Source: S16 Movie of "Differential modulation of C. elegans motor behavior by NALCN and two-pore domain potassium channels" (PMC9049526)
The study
The authors use genetics and behavioural tests in the nematode Caenorhabditis elegans to ask how two-pore domain potassium channels (outward potassium "leak", encoded by twk genes and unc-58) and the NALCN cation channel (inward sodium leak) affect body posture and crawling.

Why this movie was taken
It belongs to a set of movies of single and double mutants, filmed during forward or backward locomotion. The animal tested carries loss-of-function mutations in two potassium channel genes, twk-40 and unc-58; this is the "Backward" movie of that double mutant. In the backward test, a young adult on an agar (NGM) plate with a thin lawn of bacteria is touched gently on the head with a worm pick; the large dark object in the first frame is presumably the pick. Single panel, transmitted light, no fluorescent marker, so colours carry no information. The smaller worms and other objects nearby are not described in the paper. Frame interval and scale are not given.

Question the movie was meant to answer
How does a worm lacking both channels move and hold its body after a touch to the head?

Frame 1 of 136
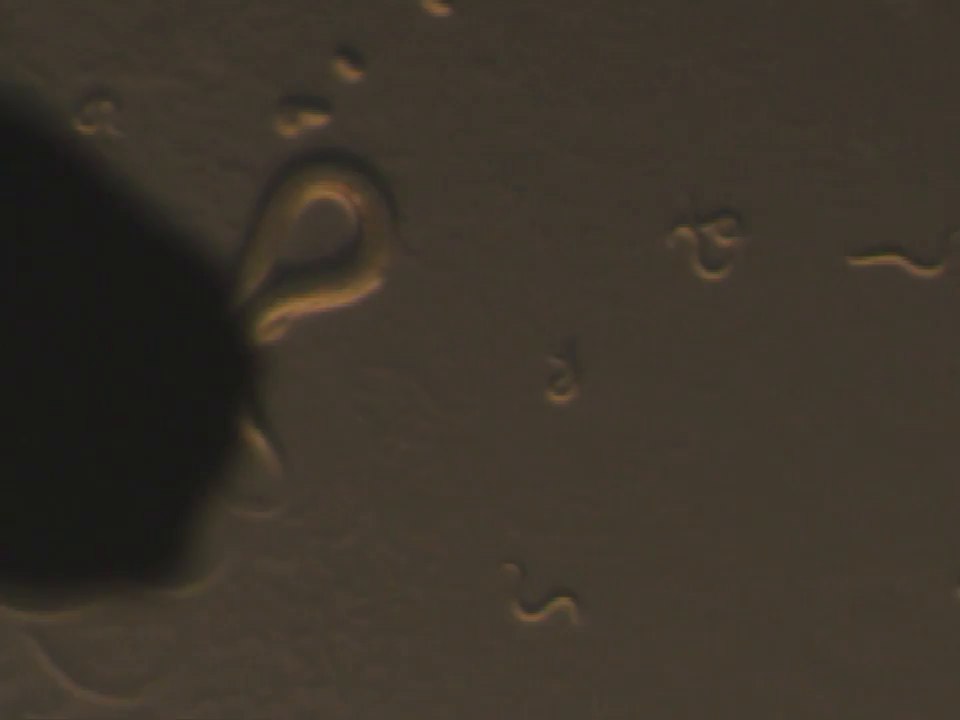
The system is a crawling circuit in a young adult *C. elegans*: touch neurons in the anterior body, command interneurons, motor neurons and body-wall muscle. In wild-type worms, gentle head touch activates ALM and AVM, which recruit backward command interneurons, chiefly AVA and AVD. These drive the cholinergic A-type motor neurons, and muscle contracts on one side while GABAergic D-type neurons relax the other, so a shallow wave travels from tail to head. Potassium leak through TWK channels holds excitable cells near rest, opposing NALCN's depolarizing sodium leak. Without TWK-40 and UNC-58, the expectation is over-excitable cells and perhaps deeper bends, though UNC-58's contribution is less predictable.

The adult is already strongly bent: its midbody folds into a teardrop loop, bringing distant body regions close together beside the pick. Muscle on the inner side is probably shortened far beyond a normal crawling bend, but contact with the pick could add to the fold. The pick hides part of the body, so I cannot yet assign head and tail; a tapered piece emerging farther along the pick may be this animal's other end or another worm. One still frame shows posture, not reversal. The small worms nearby, several also curled, are probably larvae of unstated genotype.

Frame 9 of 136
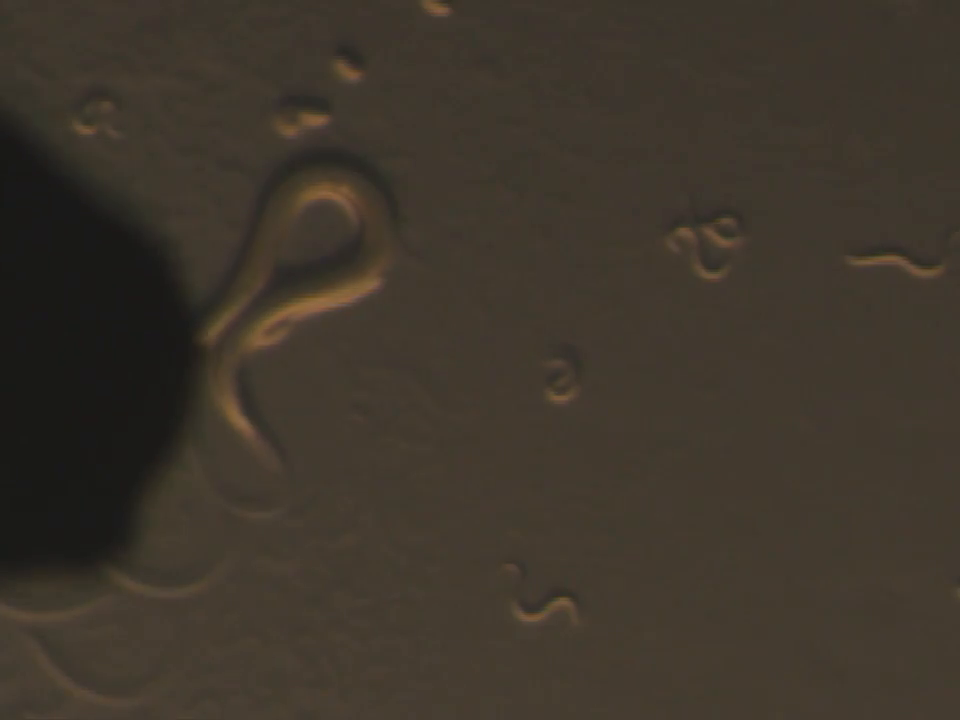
The worm holds its deep fold as the pick withdraws, and no reversal has begun. The fold therefore does not depend on continued pressure from the pick. Body-wall muscle is probably keeping the inner side shortened, although the water film that pins a worm to agar could also preserve a bend passively. The first five frames repeat one still, so little real time has passed.

The loop stays put, but the end away from the pick begins to draw back along its own path, by roughly half a body width. The worm may thus already be creeping forward through its fold, although the lifting pick also changes the light on this region.

Uncovering the body settles the earlier doubt: the tapered piece is this animal's other end, continuous with the lower arm of the loop through a bend of opposite sign. Neighbouring body regions can thus still bend in opposite directions, and the animal is not simply coiled to one side. The tapered end meets faint curved grooves, probably its own crawling track, so I tentatively call it the tail. The head would then be the end still at the pick, fitting a head touch.

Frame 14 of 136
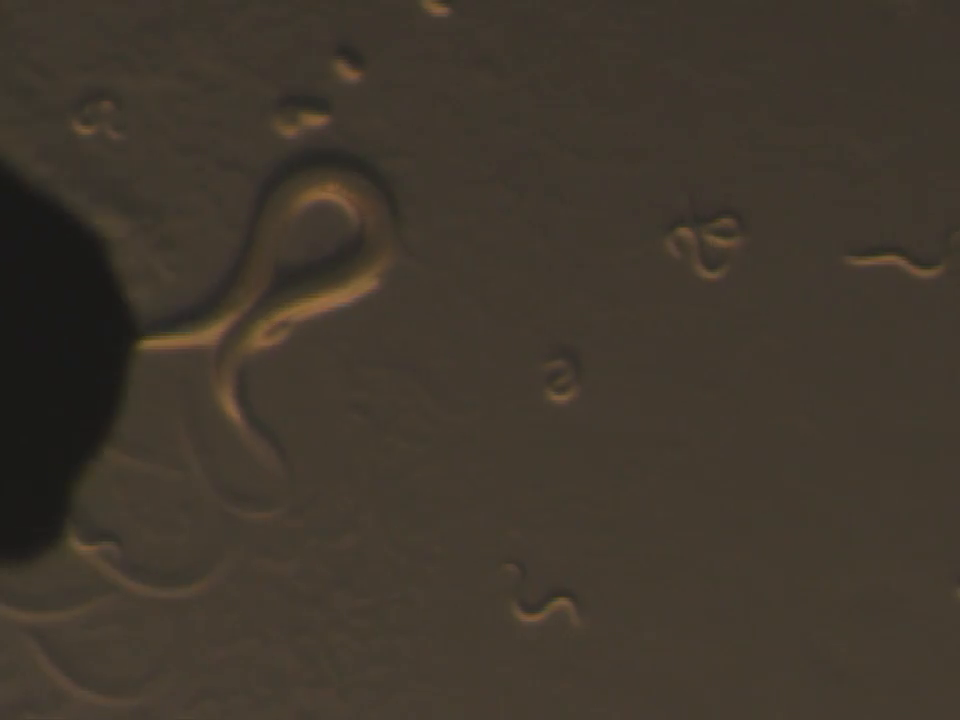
The worm is sliding slowly forward, not backward. The end away from the pick keeps drawing back along its own path, by more than another half body width, while the loop and the crossing of its arms hold their places. A bend that stays fixed on the agar while tissue passes through it is travelling along the body, toward the presumed tail, so the deep fold is not locked. In wild type, AVB interneurons and B-type motor neurons drive such movement; which neurons act here is not measured.

The retreating pick also uncovers more of the animal: the upper arm continues past the lower arm and turns away in a gentle bend opposite to the loop's. The deep fold is thus flanked by opposite bends on both sides. The muscle pattern still alternates along the body, but one bend is exaggerated, as expected if weakened potassium leak leaves motor neurons or muscle over-excitable.

The newly exposed end looks narrow and fairly straight where it meets the pick. It may have been pulled or pressed there, so towing by the pick could contribute, and with the tip hidden my head-tail assignment stays tentative.

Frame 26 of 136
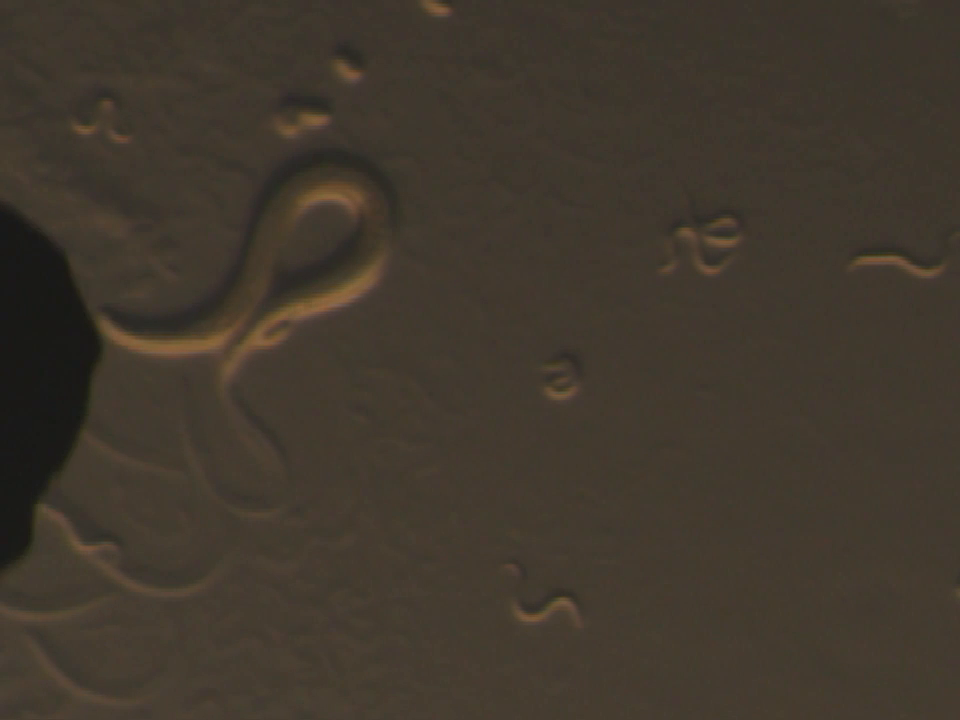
The worm keeps crawling forward, sliding through its own loop. The end away from the pick shortens toward the crossing and leaves an empty groove, supporting its identity as the tail, while the opposite end dips one way, swings back and arcs the other way, as a head steering a path would. The loop stays fixed on the agar and so keeps travelling tailward along the body.

The presumed head briefly comes free, with a gap between its tip and the pick, and the tail end keeps drawing back during those frames. The worm is therefore moving itself and not merely being towed. The pick then comes back over the tip and withdraws again, which is probably a head touch, although its contact force cannot be seen and it may have displaced the head during the later swing.

In wild type, head motor neurons set each new bend, and B-type motor neurons help the body follow it. The mutant's muscle still relays bends along the body, even one this deep, so excess excitation has not locked it. No reversal is visible yet.

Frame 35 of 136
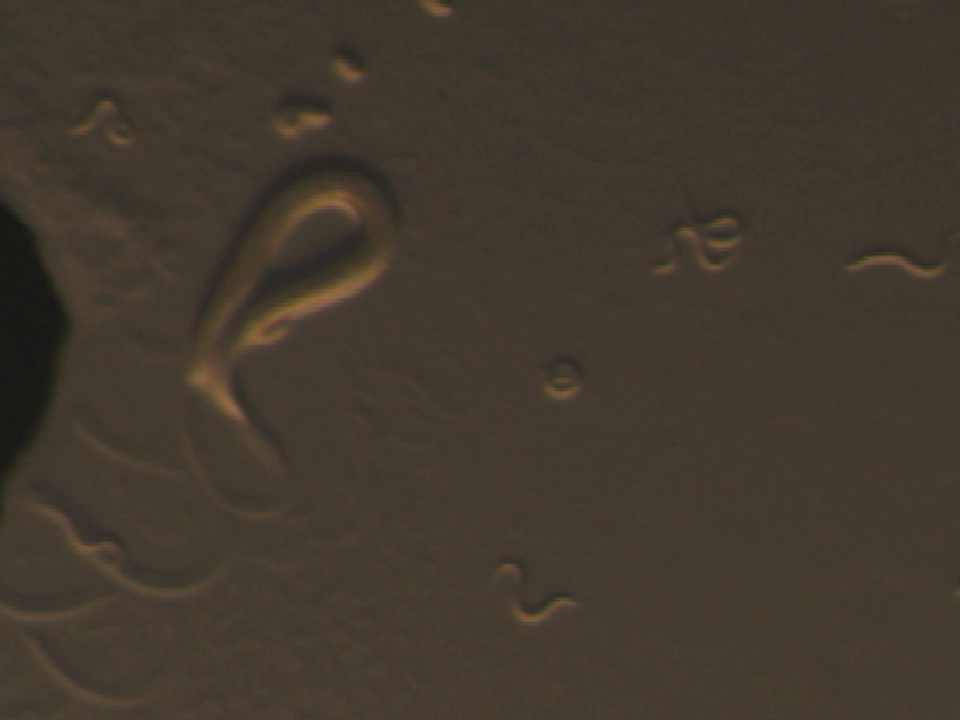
The worm stops advancing and, at the end of the interval, starts to go backward. The pick presses over the presumed head once more and draws back, and meanwhile the loop, the crossing and the tail end hold their places. Head touch in wild type inhibits forward command neurons and recruits AVD and AVA (PMC3614513), which could explain the pause; simple blocking by the pick could too.

Once free, the presumed head swings rapidly toward the tail, straightening the upper arm and closing the loop into a narrow teardrop. In the same step the tail end, which had shrunk almost to the crossing, pushes out again along its old groove. Both ends can be told apart as this begins, so the tapered tissue beyond the crossing is the tail and not a folded head.

The loop barely shifts while tissue comes out tail-first, reversing the earlier slide, so a backward wave has probably started at the tail. Neck muscle on one side has probably contracted as well, although release from the pick could add to the head's swing.

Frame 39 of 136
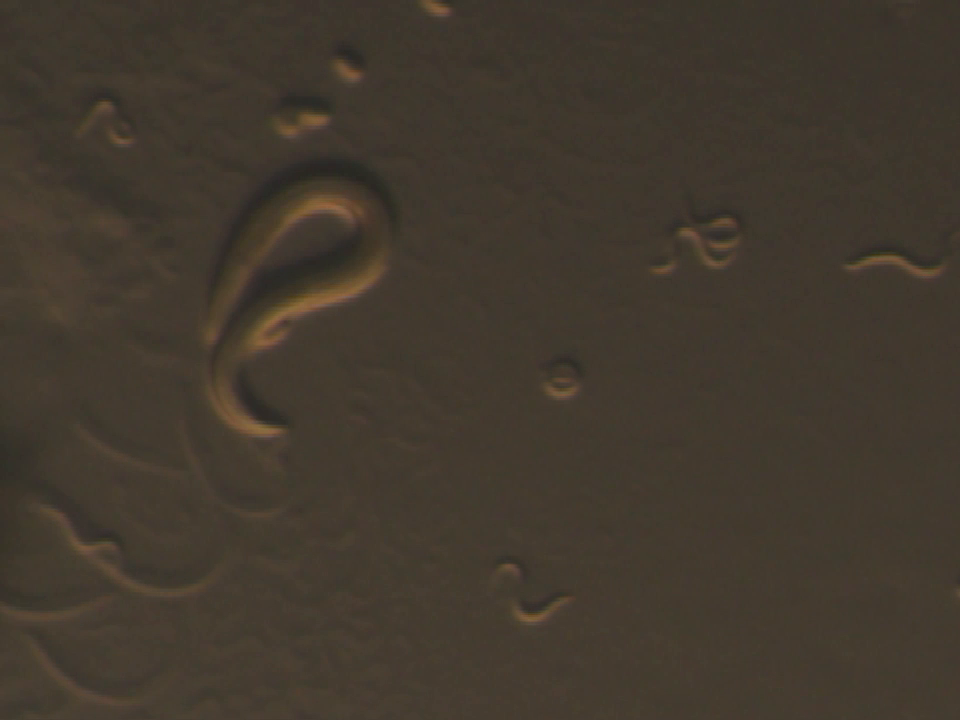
The worm is sliding backward. The presumed head end draws back up its arm toward the loop, while the opposite end pushes farther past the crossing and bends into a hook. The loop barely shifts, so tissue moves through a deep, nearly fixed bend, now tail-first. The pick is lifting away, so active muscle contraction is more likely than direct pushing. In wild type, AVA and A-type motor neurons drive such a movement; this movie does not show which neurons act here.

The hook is continuous with the lower arm, and its tip turns out of the old groove instead of retracing it. Muscle on one side of the tail has therefore shortened to start a new bend, against the curvature of the loop, so opposite bends still coexist despite loss of both channels.

The displacement is still small. If I have the ends reversed, this would be forward motion, but the end shapes do not argue for that: in the paper's wild-type backward movie the leading tail also looks fairly blunt.

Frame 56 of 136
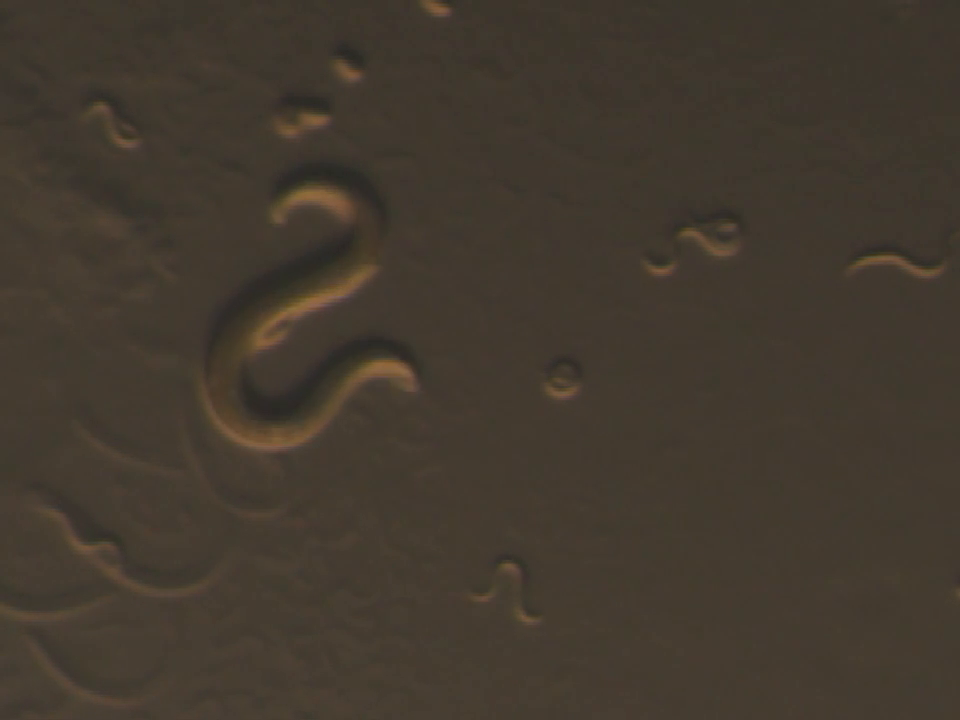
The worm is now in sustained backward crawling, if the pick-touched end is indeed the head. The presumed head withdraws steadily around the old loop as the opposite end advances, rounding its hook into a broad bend and then starting a third bend of the opposite sign. A small object beside the midbody keeps its place while tissue slides past it, so a local tail flexion plus head withdrawal is now unlikely.

Both large bends stay nearly fixed on the agar and so travel along the body toward the trailing end, as muscle waves should in reversal. The pick is gone, so muscle is supplying the thrust, probably driven by AVA and A-type motor neurons. Losing both channels has therefore not abolished alternation or wave propagation, but the bends remain deep, consistent with strong motor excitation.

The trailing end drags no thin whip behind it, whereas the tail of this genotype does so when crawling forward in the paper's companion movie. That favours reversal, although neither end is resolved well enough to prove it.

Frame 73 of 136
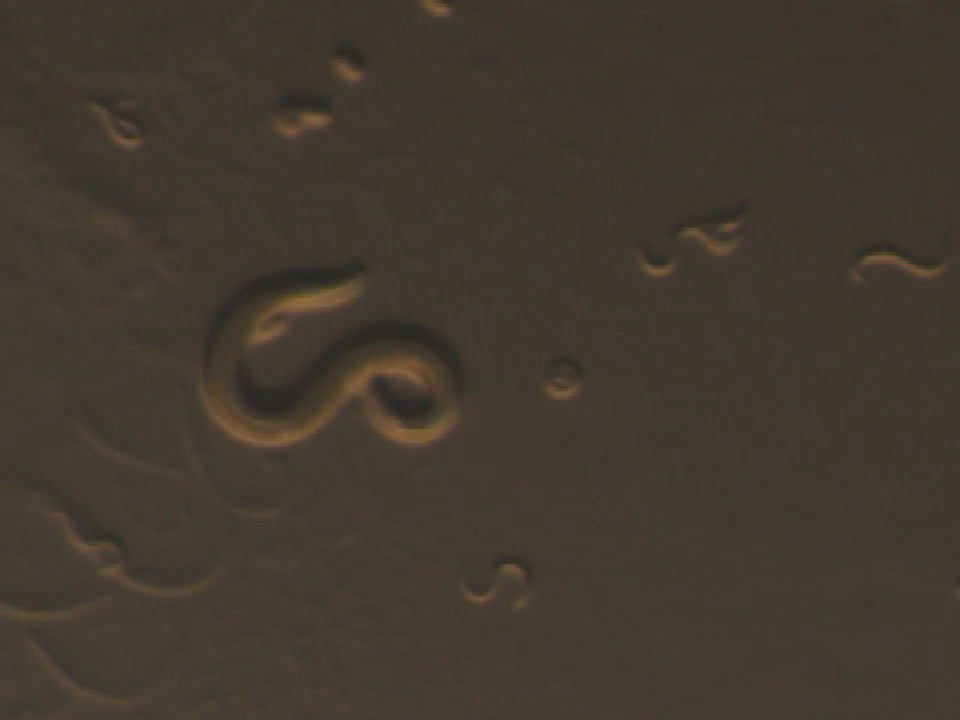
The worm keeps sliding toward its presumed tail, but the newest bend overshoots. The trailing end withdraws along its own path and its hook unwinds to nearly straight, as if that bend has run off the body. The midbody bend stays fixed on the agar while tissue passes through it, so waves still travel the full body length.

At the leading end, the third bend keeps tightening in one direction, first a hook, then a ring whose tip meets the worm's own body by the end of the interval. Muscle on that side probably stays contracted too long before the opposite side takes over. In other work, A-type motor neurons generate reversal rhythms themselves (PMC5780044), so weakened potassium leak might prolong their active phase, or AVA might drive them harder. Neither is measured here.

Propagation thus looks intact, with bend amplitude poorly limited. The trailing tip narrows but leaves no dragging whip, so a reversal with a curling tail remains the better reading than forward motion with a deep head bend.

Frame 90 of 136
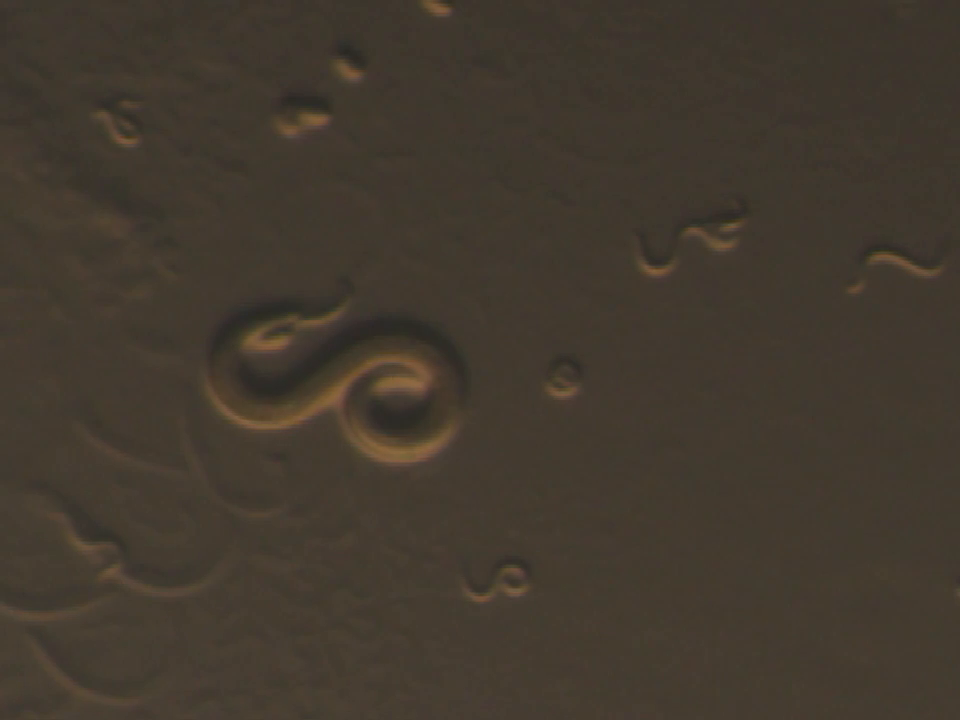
The worm keeps sliding in the same direction, but its leading end now winds into a spiral. After meeting the body, that end turns along the inner face of its own loop, and more tissue feeds into the coil, which widens. Muscle on that side therefore probably stays shortened, without a visible switch to the opposite bend; body contact and surface tension probably help guide the tip inward. The midbody still bends the other way, so excitation is not uniformly one-sided. With no new opposite bend starting, thrust now circulates into coiling rather than carrying the animal away, plausibly because weakened potassium leak delays the switch.

At the trailing end, a thin strand emerges as the thicker body withdraws. It stays in place while the adult slides, and it joins the small object that has lain beside the midbody from the start, so it is another small worm and not a whip-like tail. It says nothing about which end of the adult is the head.

A nearby small worm also closes one end into a ring; its genotype is unstated.

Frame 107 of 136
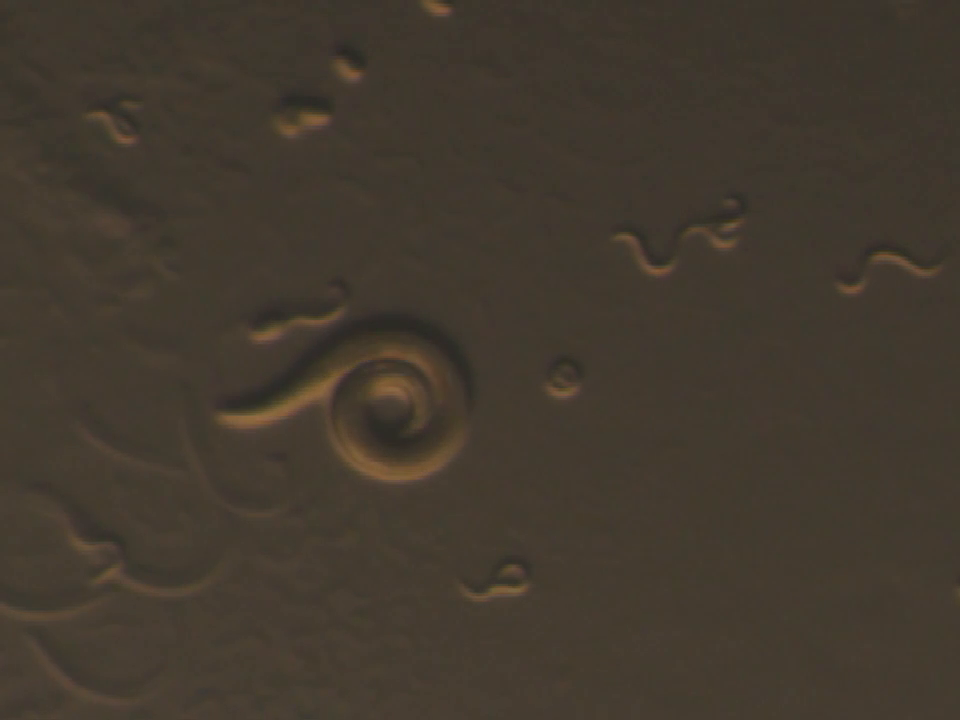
The worm keeps driving tail-first, probably, and winds most of its body into one tight spiral. The leading tip advances roughly a quarter turn along the coil's inner face while the trailing end is drawn steadily out of the last opposite bend, which leaves only a gentle counter-curve near that end. Older bends thus still run off the body, but no opposite bend replaces them at the leading end. Muscle there has probably stayed shortened on one side, as if the motor rhythm sustains one phase without switching. Loss of TWK-40's potassium leak could prolong that excitation, although the coil itself also guides the tip inward.

The small worm is left behind as a separate animal, which frees the adult's trailing end to view. That end reaches nearly full body width close to its tip and drags no whip, while the inner tip narrows to a slender point. Both favour reversal with a coiling tail, though overlap within the spiral keeps this short of proof. If so, this is not the wild-type omega turn, which follows a reversal with a steep ventral bend of the head (PMC3614513).

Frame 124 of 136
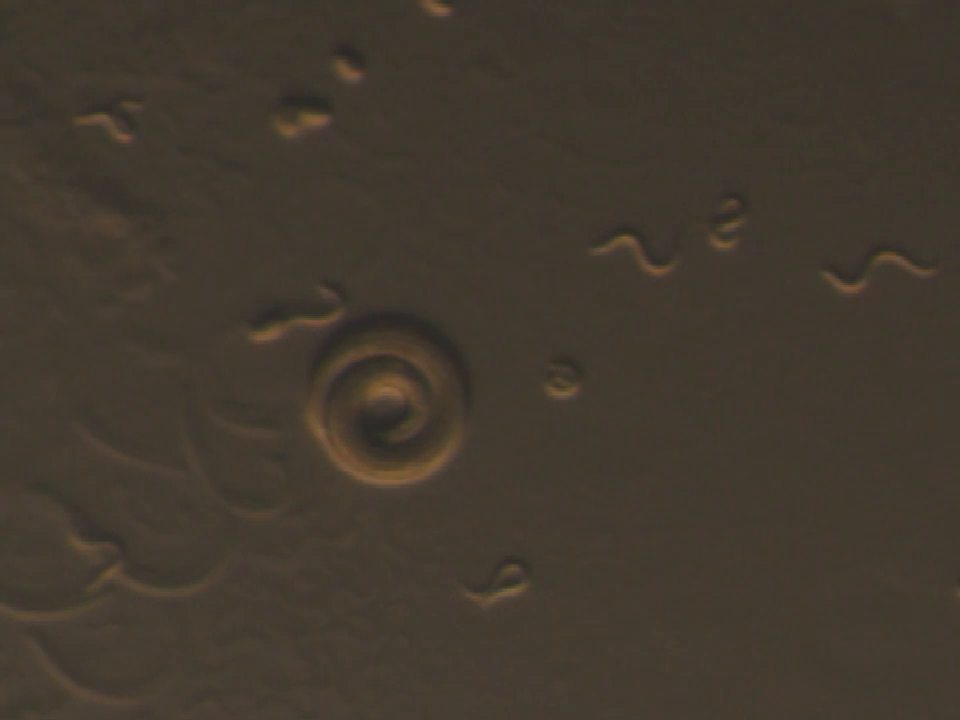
The worm finishes coiling: its whole body now bends to one side, and travel has nearly stopped. The trailing end is pulled in quickly, leaving an empty groove, until it lies flush against the outer turn. The last counter-curve has thus run off the body with no opposite bend to replace it. For the remainder of the interval the coil barely changes, apart from a slight creep of the outer end, so the slide ended once alternating bends were gone, as expected if thrust needs bends of both signs pushing on the agar.

Muscle on the inner side probably stays shortened, perhaps because weakened potassium leak keeps one set of motor neurons active. Adhesion between the turns could also hold the coil after drive falls, and this posture cannot separate the two. Nearby small worms of unstated genotype still crawl in shallow waves, so the agar itself permits undulation.

The trailing end narrows only over its last short stretch as it is drawn in, and leaves no whip behind. This fits a head better than a tail, so reversal remains the favoured reading, together with the presumed touch site.

